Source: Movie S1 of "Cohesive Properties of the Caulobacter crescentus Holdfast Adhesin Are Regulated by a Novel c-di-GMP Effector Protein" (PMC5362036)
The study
Caulobacter crescentus is a freshwater bacterium whose stalked cells stick to surfaces with the holdfast, a polysaccharide-containing adhesin at one cell pole, at the tip of the stalk. The authors delete hfsK, a gene for a predicted N-acyltransferase, and test whether this affects the holdfast and surface attachment.

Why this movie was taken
It is part of the tests of holdfast under shear stress. ΔhfsK mutant cells were grown in a microfluidic channel (40 µm wide, 25 µm high) under a constant flow of PYE medium containing 1 µg/ml Oregon Green-labelled wheat germ agglutinin (OG-WGA), a lectin that stains holdfast (green). The green fluorescence is overlaid on a transmitted-light image in which the cell body looks dark. Single panel, no wild-type control in this file. The printed clock runs from 0 to 1180 s; 60 frames, so about 20 s apart if evenly spaced. Scale bar 3 µm. The flow direction is not marked.

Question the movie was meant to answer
How do a ΔhfsK cell and its stained holdfast material behave over time under flow?

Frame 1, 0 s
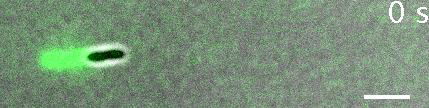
A single ΔhfsK Caulobacter cell is being held against flowing medium, presumably by its holdfast, and it already has far more lectin-binding material at one pole than a compact anchor would show. In wild-type cells, known from other work, the Hfs machinery assembles and exports a polysaccharide rich in N-acetylglucosamine at the old pole. This polysaccharide stays tethered to the envelope by anchor proteins and sets into a tiny, very strong adhesive pad, normally a diffraction-limited spot with WGA. HfsK is a predicted N-acyltransferase, so it may modify this polymer; without it, the material could be less cohesive or less firmly anchored. Shear tests this by pulling on every link: surface to holdfast, polymer to polymer, and holdfast to cell.

Here OG-WGA marks a continuous band about 3 µm long and over 1 µm wide, longer than the roughly 2 µm cell body and meeting it at one pole. Saturated glow probably exaggerates its width, but not its elongation. The polymer has therefore spread or been drawn out before the clock starts. One frame cannot say whether the cell has slid away from its deposit or the flow has stretched material off a fixed cell. No stalk is resolved, and free lectin probably contributes to the faint background.

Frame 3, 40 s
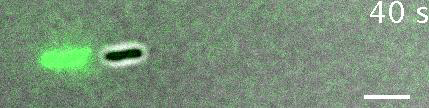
The cell has slipped about 1.2 µm away from its own adhesive, while the adhesive has stayed put. It barely moved for the first 20 s, then shifted within the next 20 s, so its hold yielded abruptly rather than creeping steadily. The OG-WGA-stained deposit kept its place and overall shape, showing that the polymer still grips the glass or channel wall. The weak link is therefore probably within the polymer or between holdfast and cell. This favours the first option raised at 0 s: a cell displaced from a fixed deposit.

The cell is not free, because unattached bacteria in this flow would probably leave the field well within 20 s. It keeps its orientation, with a roughly 0.9 µm gap behind it and no stained strand resolved there. An unresolved stalk, a polymer thread too thin to detect, or fresh holdfast could be restraining it. Drag probably drove the move, making its direction the likely downstream one.

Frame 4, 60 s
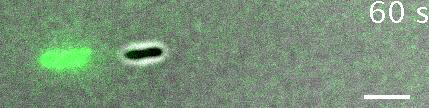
The cell is still slipping away from its deposit while something continues to restrain it. It moved another 1.3 µm or so in 20 s, close to the previous shift, widening the gap to about 2.2 µm. My 40 s reading of an abrupt yield now fits only the onset; since then the hold looks more like repeated or continuous slip, which 20 s sampling cannot separate.

An average of about 0.06 µm/s is probably far slower than free drift in this flow, and the cell keeps one pole pointing back at the deposit, as expected if it is restrained there. Stalk growth is much too slow to add this length, so an elongating stalk cannot explain it. A soft polymer thread paying out, or a pole dragging over the surface on weak adhesive, is more likely. No stained strand rises clearly above background, so any thread must be very thin. The OG-WGA-bound deposit itself has not moved.

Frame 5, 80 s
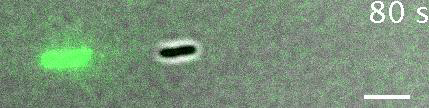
The cell's restraint is giving way faster. The cell moved about 2.2 µm in this 20 s, against roughly 1.3 µm in the interval before, and the gap to the deposit has doubled to about 4.4 µm. Its long axis still points back to the deposit and it travels along that axis. This fits a tethered cell trailing in the flow, although flow alignment near a wall could look similar.

If drag is roughly steady, a simple elastic tether should slow as it tightens. Speeding up instead suggests polymer that yields like a viscous fluid, thinning and resisting less as it extends, or a polar contact losing its grip. A faint, narrow OG-WGA signal extends about 1 µm from the deposit's cell-facing end, so a little polymer has probably been drawn out or left there. No stained spot marks the trailing pole and no track can be followed to it, so the rest of any link is sparse. The deposit itself remains fixed and similar in size; a very thin thread would need little of its material, and saturation could hide such a loss.

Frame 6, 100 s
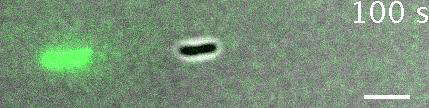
The cell is still giving way to the flow, but more slowly. It moved about 1.3 µm in this interval, against 2.2 µm in the last, and the gap to its fixed deposit is now about 5.8 µm. The speeding up I read at 80 s has not continued, which weakens the idea of a polymer thread that simply thins and resists less and less.

Uneven steps fit better with a restraint that partly fails and then catches again. Polymer could be pulled out of the deposit in bursts, a stretched thread could stiffen, or weak contacts at the trailing pole could break and re-form. Small changes in drag, from flow or the cell's height above the wall, could also contribute.

Faint OG-WGA specks lie just beyond the deposit on its cell-facing side, roughly in line with the cell. They may be the root of a thread, but are close to background. The cell keeps its orientation, consistent with restraint at its trailing pole.

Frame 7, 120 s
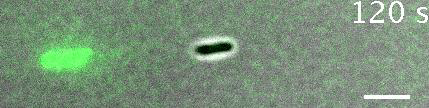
The cell is still yielding to the flow, but its restraint is holding a little better. It moved about 1.0-1.1 µm in this interval, after 1.3 and 2.2 µm in the two before, so the gap to the fixed deposit is now about 6.8 µm. The latest drop is small, but two slower intervals in a row lean toward a polymer thread that resists more as it lengthens, for example as chains align or slack runs out, rather than the random catch-and-release I favoured at 100 s. Polymer being drawn more slowly from the deposit would look the same.

Faint OG-WGA signal again extends about 2 µm from the deposit's cell-facing end. Its return makes background noise less likely and modestly supports a drawn-out root of holdfast polymer, though no stained link can be followed to the cell. The cell's trailing pole still points back toward the deposit and carries no clear stained spot, so how the pole is held remains unseen.

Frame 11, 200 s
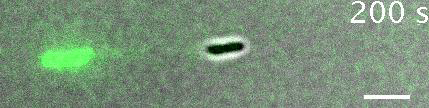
The cell has come to a stop: whatever restrains it now balances the pull of the flow. It slipped only about 0.7 µm more by 140 s, then stayed within about 0.1 µm for the next minute, with the gap to its deposit at roughly 7.4 µm. Steps shrinking from 2.2 µm to almost nothing strengthen the 120 s reading of resistance rising with extension, and argue against a thread that simply flows like a viscous liquid, which should keep lengthening under steady drag.

A thread of aligned, cross-linked chains drawn taut would stop this way. Alternatively, the trailing pole may have gripped the surface with residual or newly secreted holdfast. A drop in flow is also possible. OG-WGA signal around that pole is perhaps slightly raised, but close to noise, so it does not decide. The faint root beside the deposit persists in place, supporting real, surface-bound or tensioned polymer there.

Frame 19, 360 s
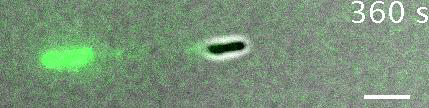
The stalled cell is now gathering holdfast-like material behind its trailing pole, so this is probably where it is held and where new adhesive is being laid down. OG-WGA signal there was barely above background at 200 s, but it strengthens gradually and by 360 s forms a faint, diffuse patch within about 1 µm of the pole. Meanwhile the cell has crept only about 0.1 µm, with its orientation unchanged.

The simplest explanation is continued polymer export: during slip, new material would be smeared thinly along the path, whereas a stationary pole lets it accumulate. Slow lectin binding to polymer already there, or material collecting along a thread, could look similar. The offset from the cell body would suit a short stalk, though none is resolved.

The cell stopped before this patch became clear, so the patch may reinforce the hold rather than have caused the stop. The old deposit and its faint root remain fixed, with no visible link across the gap.

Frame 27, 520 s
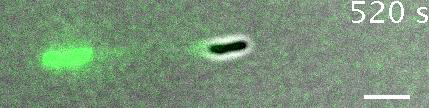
The cell's hold on the surface is withstanding the flow, with only very slow creep, while more lectin-binding material gathers at its trailing pole. The cell shifted by roughly 0.1 µm in 160 s, about a hundred times slower than its fastest slip, and kept its orientation. Such a long stall makes a brief catch unlikely, but a taut polymer thread and a local grip at the trailing pole both still fit.

OG-WGA signal behind that pole has risen by about a third since 360 s, while the root of the old deposit kept its brightness, so a focus or gain change is unlikely. Continued polymer export is the simplest source, though slow lectin binding to polymer already there would also raise the signal. The material remains a diffuse patch about 1 µm across and has not condensed into a compact spot. Poorly cohesive polymer, plausible without HfsK, would look like this, but so would sparse polymer blurred by focus.

The old deposit and its faint root stay fixed, so the polymer left behind still grips the surface well, and no continuous link to the cell is resolved.

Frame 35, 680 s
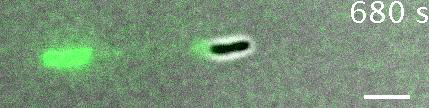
The cell stays anchored while more holdfast-like polymer probably builds up at its trailing pole. OG-WGA signal there keeps rising gradually and by 680 s is clearly brighter than at 520 s, close against the pole. A nearly stationary pole that keeps exporting polymer would produce this; slow lectin binding to older polymer remains possible. The patch is still broad and far dimmer than the old deposit, so it has not become a compact wild-type-like pad.

The trailing pole has advanced only about 0.08 µm, whereas the opposite pole has advanced by about 0.13 µm. The cell body has lengthened by about 5% since the stall began, so it is probably growing, and part of the "creep" I reported at 360 and 520 s was growth rather than slip.

The old deposit and its faint root remain fixed. Fresh polymer may reinforce the hold, but a taut, unseen thread could still carry the load.

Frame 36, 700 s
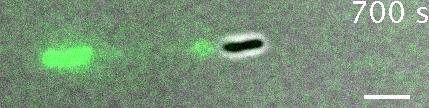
The cell has broken its stall and slipped about 0.9 µm in 20 s, more than in the previous several minutes, leaving its newer adhesive behind. Both poles moved together, so this is displacement rather than growth. The OG-WGA-stained patch that had built up against the trailing pole stayed in place and now stands alone, with its near edge roughly 0.7 µm from the cell.

This repeats the first slip on a smaller scale. The newer polymer also grips the surface better than it holds the cell, so the weak link again probably lies within the polymer or where it joins the pole or stalk. Its fixed position strengthens the idea that the cell had been held locally, and weakens my 200 s picture of a taut thread running all the way back to the old deposit.

The cell keeps its orientation and has not washed away, so a thin, unseen strand from the newer patch probably still restrains it.

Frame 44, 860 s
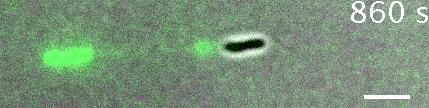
The cell's restraint has caught again after the 700 s slip and held for 160 s, with the trailing pole shifting by only about 0.05 µm. Failure at 700 s was therefore partial: probably some polymer links to the pole broke or paid out until the remaining ones balanced the drag, as in the first stall.

The newer OG-WGA-stained patch stays about 0.7 µm behind the trailing pole, yet it has kept brightening, by about 10-15% overall and more on the side facing the cell. The root of the old deposit did not brighten, so this is not simply focus. Either the pole still feeds the patch through an unseen strand, or lectin is still binding polymer laid down earlier; a pole no longer touching its patch makes the second more plausible than before. No third patch is evident at the pole, but the earlier one also took minutes to emerge, so export may continue undetected.

Faint signal beside the old deposit now appears in places as a thin line 2-3 µm long, directed along the cell's path. This supports drawn-out holdfast polymer left on the surface, although it fades into background before the newer patch, so a continuous tether remains unproven.

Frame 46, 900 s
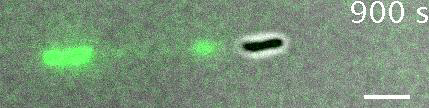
The cell's restraint has failed again, and the cell is slipping away from its newer adhesive. Both poles advanced together by about 0.6 µm in each 20 s interval, so this is displacement rather than growth. It is slower than the first long slip but nearly even across the two intervals, suggesting polymer paying out or a pole dragging on weak contacts. The hold regained after 700 s was therefore temporary.

The newer OG-WGA-stained patch stayed fixed, and the gap to the trailing pole widened from about 0.7 to 1.8 µm. This again places the weak link within the polymer or where it joins the cell. The cell's slow pace and steady orientation imply that something still restrains it, though no stained strand is visible.

The patch continues its gradual brightening although the pole has left it, and it keeps its width, so it is not recoiling into a compact spot. Slow lectin binding to polymer already on the surface explains this best, so brightening alone is weaker evidence for export than I suggested at 680 s.

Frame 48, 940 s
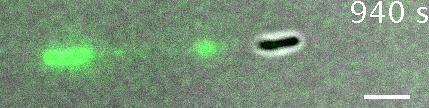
The cell is still being drawn slowly away from its newer adhesive, and its restraint is now giving way at a nearly constant rate. Both poles advanced by about 0.5 µm in each 20 s interval, only slightly less than before, widening the gap to about 2.7 µm.

If drag is roughly constant, this steadiness argues against a single thread that thins and weakens as it stretches, because that should speed up. It also shows little of the stiffening I inferred from the first slip, though that slip slowed only at larger gaps. Polymer fed evenly from a reservoir, either the patch or the pole, or a pole dragging with steady friction, fits better.

The core of the newer OG-WGA-stained patch stays fixed and barely brightens, but its cell-facing flank has become clearly brighter. Polymer drawn toward the departing pole, or lectin binding to polymer left there, would do this. The trailing pole carries no distinct stained spot; any polymer exported during this slip would probably be spread too thinly to see.

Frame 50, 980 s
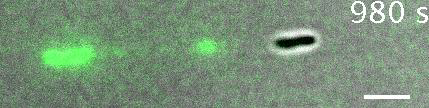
The cell is still being pulled away from its newer adhesive without its restraint either letting go or catching. Both poles moved about 0.5 µm and then 0.6 µm, widening the gap to about 3.8 µm. The small difference between steps is near measurement error, so the slip has kept almost the same pace since 860 s.

Over that time the gap has grown about fivefold, yet resistance has hardly changed. This further weakens the idea of one fixed-mass thread being stretched, which should thin and weaken or tighten. Polymer drawn steadily from the patch or pole, or a pole sliding with constant friction, fits better. The first slip peaked at over three times this speed across similar gaps, so the restraint, or the drag, probably differs now.

The old deposit, newer patch and cell lie on nearly one straight line, as expected for passive displacement by steady flow rather than wandering motility. The newer patch stays fixed without clear loss of OG-WGA signal, and no stained strand is resolved.

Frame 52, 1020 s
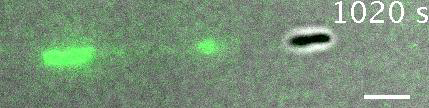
The cell's restraint is beginning to resist the flow more strongly. Both poles advanced about 0.65 µm in the first 20 s but only about 0.35 µm in the next, the slowest step since this slip began. The gap to the newer adhesive is now about 4.7 µm. The nearly constant pace I stressed at 980 s has not lasted, so steady friction or evenly fed polymer is less convincing as the whole explanation.

The first slip also slowed after several micrometres, which makes stiffening of drawn-out polymer plausible again. A pole catching on the surface, fresh polymer export or a dip in flow could also slow the cell, and one short step cannot separate them.

Both OG-WGA-stained deposits stay fixed. Faint signal on the newer patch's cell-facing side has strengthened since 940 s and is now above background, so this patch probably has a short drawn-out root like that of the old deposit. The trailing pole shows no distinct stained spot.

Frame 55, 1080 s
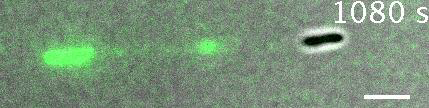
The cell's restraint briefly caught and then gave way again. Both poles stayed within about 0.1 µm of their positions until 1040 s, then advanced together by roughly 0.4 µm in each of the next two 20 s intervals, widening the gap to the newer adhesive to about 5.5 µm. The slowing at 1020 s therefore led only to a short arrest, and the stiffening thread I revived there does not explain the renewed slip unless part of it failed.

Weak polymer contacts that form and break at the trailing pole, or polymer released in bursts, fit this stick-slip better, though a brief dip in flow would look similar. The resumed pace is slightly below the earlier 0.5-0.6 µm per interval, so some added resistance may remain.

Both OG-WGA-stained deposits stay fixed, showing again that the polymer grips the surface better than it holds the cell. No stained spot or strand is resolved at the trailing pole, so the restraint itself remains unseen.

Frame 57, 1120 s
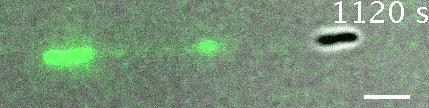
The cell is still being pulled off its newer adhesive at a slow, fairly even pace, so the restraint that caught briefly at 1040 s has not recovered a lasting hold. Both poles advanced together by about 0.5 µm and then 0.4 µm, widening the gap to the newer patch to about 6.4 µm. That pace is close to the one before the catch, which weakens my 1080 s suggestion of lasting added resistance.

The first slip was tapering toward a stall at a similar gap, but this one shows no clear slowing. Resistance therefore does not seem to depend simply on distance from the last deposit. Weak polymer contacts repeatedly breaking and re-forming at the trailing pole, or polymer paid out from the cell, explain this better than a fixed length of thread drawn taut.

Both OG-WGA-stained deposits and the faint root of the older one stay fixed. The trailing pole still shows no distinct stained material, so new export remains unproven.

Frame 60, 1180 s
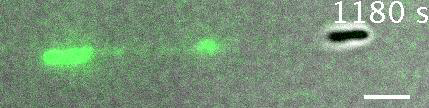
The cell's restraint is resisting more strongly but still yields, so the cell ends the movie neither anchored nor washed away. Both poles advanced by only about 0.15, 0.3 and 0.3 µm in successive 20 s intervals, against 0.4-0.5 µm before, and the gap to the newer patch is now about 7 µm. This slowing comes near the distance where the first slip stalled, so at 1120 s I dismissed dependence on distance too firmly. Yet the pace picked up again within the interval, which fits polymer contacts partly catching and then giving way better than steady tightening. A flow change remains possible.

Both OG-WGA-stained deposits stay fixed, and a very faint, narrow line now spans the gap between them along the path of the first slip. The cell therefore left a thin polymer trail there, which lectin has probably been labelling slowly, since the pole passed many minutes ago. The trailing pole has no distinct stained spot, and no strand can be followed to it from the newer patch. Across the movie, this cell slips while its polymer holds the surface, consistent with poorly cohesive or poorly cell-anchored holdfast. Linking that to HfsK requires wild-type cells under the same flow.

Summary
A Caulobacter cell resists flow through linked contacts: surface to holdfast, polymer to polymer, and holdfast to cell pole. In this ΔhfsK cell the surface contact held while the cell came away. At 0 s the cell touched a large OG-WGA-stained deposit. After 20 s it slipped, by up to about 2.2 µm per 20 s, then slowed and stalled by about 140 s some 7.4 µm away. During the stall, lectin-binding material gathered behind its trailing pole, faint at 360 s and clear by 680 s, probably from continued export plus slow lectin binding. At 700 s the cell slipped about 0.9 µm off this newer patch, held again until 860 s, then moved on unevenly, with a brief catch near 1040 s. By 1180 s it was about 7 µm beyond the patch and almost 16 µm from its starting position. Both deposits stayed fixed, and a very faint polymer trail between them emerged late. The cell never washed away, so something unseen probably restrained it: a thin polymer thread or weak, renewable contacts at the pole.

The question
Under flow, this ΔhfsK cell repeatedly moves away from its holdfast material, which stays stuck to the surface. The movie answers the behavioural question clearly for this one cell. The first separation shows between 20 and 120 s, the second deposit at 680 s, and its abandonment from 700 s, plainly at 980 and 1180 s. The mechanism is answered only partly. The weak link lies within the polymer or between holdfast and cell, but the frames cannot separate poor cohesion from poor anchoring. The faint trail joins the two deposits, and no stained tether is resolved from the newer patch to the cell. Other ΔhfsK movies of this study make an unseen tether plausible: in one, a freed cell disappears within 2 s, and in another, a holdfast filament becomes conspicuous only when it breaks and condenses. The movie cannot attribute the behaviour to loss of HfsK without wild-type and complemented cells under the same flow.

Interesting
1. Visible adhesive built up where the cell stalled, while its faster path carried only a short root and a very faint trail. Steady export could be smeared thinly during slip and pile up during pauses. Moderately sure, because the patch kept brightening after the pole left and the trail brightened long after the cell had passed, which points to slow lectin binding as well. Pulse-labelling with two WGA colours, or blocking export, would separate the two.

2. The cell moved in stick-slip fashion and stayed aligned with its path, though no stained link reached it. The drawn-out roots beside both deposits hint at threads. Confident in the uneven motion, unsure of its cause. Stopping or reversing the flow would reveal elastic recoil, and tracer beads would exclude flow changes. Varying the lectin dose would test whether multivalent WGA alters the polymer.

3. The cell lengthened by roughly 7%, mostly during the long stall, so it probably kept growing while held. Fairly sure, although focus affects apparent length. Longer recordings through division would show whether growth, and the added drag it brings, influences when the hold fails.

